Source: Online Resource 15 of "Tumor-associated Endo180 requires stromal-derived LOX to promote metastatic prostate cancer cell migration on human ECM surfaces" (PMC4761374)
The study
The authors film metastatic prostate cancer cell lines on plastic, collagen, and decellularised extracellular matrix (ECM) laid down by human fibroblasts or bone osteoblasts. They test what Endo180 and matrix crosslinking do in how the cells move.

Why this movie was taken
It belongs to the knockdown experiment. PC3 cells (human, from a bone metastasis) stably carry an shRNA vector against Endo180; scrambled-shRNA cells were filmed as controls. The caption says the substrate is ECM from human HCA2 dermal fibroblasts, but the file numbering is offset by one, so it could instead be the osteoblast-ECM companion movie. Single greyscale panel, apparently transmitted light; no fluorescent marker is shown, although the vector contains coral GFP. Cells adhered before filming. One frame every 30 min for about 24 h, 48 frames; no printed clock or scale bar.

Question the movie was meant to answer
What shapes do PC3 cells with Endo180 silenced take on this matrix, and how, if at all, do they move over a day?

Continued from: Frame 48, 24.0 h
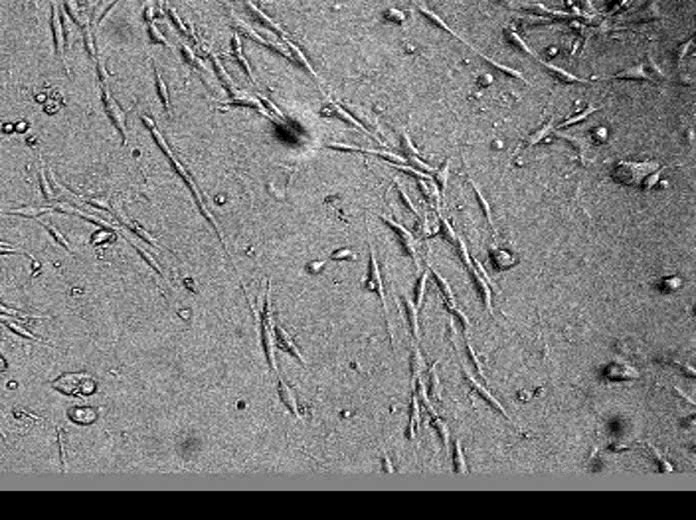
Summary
PC3 cells grip the matrix through integrins, extend actin-driven processes and use actomyosin tension to free the rear. None of these molecules is visible here, so this mechanism comes from other work; in other cells Endo180 promotes tail retraction through Rho–ROCK–myosin signalling (PMC9033714). With Endo180 silenced, most cells begin as slender spindles sharing a local axis (0.0 h), probably guided by matrix fibres that the movie does not resolve. They repeatedly release their ends, slide, round up and respread. Many roundings are divisions, beginning with an upper-left spindle that is two spheres at 1.0 h; a sphere above the central cluster splits at 8.7 h, and its daughters realign by 9.7 h. A central spindle stays put from 7.7 to 9.7 h, climbs its axis by roughly two and a half body lengths until 16.3 h, then probably reverses by 17.4 h. Another cell leaves the local chain and later returns (11.7–14.8 h). By 16.3 h, spindles form end-to-end chains, which part of the cluster temporarily loses by collapsing into compact bodies (20.4 h). Much of that material respreads by 21.4 h, and the chains are more extensive at 24.0 h. Division clearly adds cells, though arrivals may also contribute.

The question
The movie answers this partly. Endo180-silenced cells are mainly elongated, often bipolar spindles (0.0, 9.7, 16.3 and 24.0 h), with fewer broad, multipointed or rounded cells; at least some of the rounded ones are mitotic. They do move, mostly in short, uneven and sometimes reversed steps along their axis, with an occasional long run (9.7–16.3 h) and departures from the local alignment (11.7 h). Some apparent displacement is post-mitotic spreading. This movie alone cannot show whether silencing changed shape, speed or persistence. Set beside the study's two scrambled-control films, the area covered by cells changes more slowly here: about 54% overlaps from one frame to the next, against about 40% in each control. That fits slower movement or shape change after silencing. But it is one field per film, cell density and matrix differ, and cells were not tracked one by one. Knockdown per cell and the matrix also remain uncertain, and half-hour sampling makes some identities uncertain.

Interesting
1. Several daughters realign along the mother's axis. One cell rounded on a thin tether at 14.8 h, and its products were aligned spindles by 16.3 h. In other cells, retraction fibres guide respreading into the mother's footprint (PMC7614879). Residual adhesions or fibres may do the same here. I am fairly confident of the pattern, not the cause. Image labelled fibronectin, chromosomes and spindle poles, then cut the tethers by laser.

2. Cells build chains whose end contacts break and re-form (16.3–24.0 h). One cell recoiled from a spindle pair by 22.0 h and met the same pair again by 23.5 h, along nearly the same line. This could reflect weak cadherin adhesion or merely shared fibre tracks. I am confident of the turnover, unsure of the mechanism. Block cadherins and compare aligned with isotropic matrices, in control and silenced cells.

3. Recovery from rounding varies widely. Some daughters respread within an hour, while the central pair, separate by 20.9 h, is still short at 24.0 h and a round body beside the chain persists. A lower-left cell went from two lobes (4.1 h) to three (5.1 h) to one broad outline (6.1 h), perhaps a failed cytokinesis. Uneven adhesion recovery, mitotic errors or damage could all contribute. I am moderately sure of the variation. Combine chromosome, caspase and adhesion reporters with Endo180 rescue.

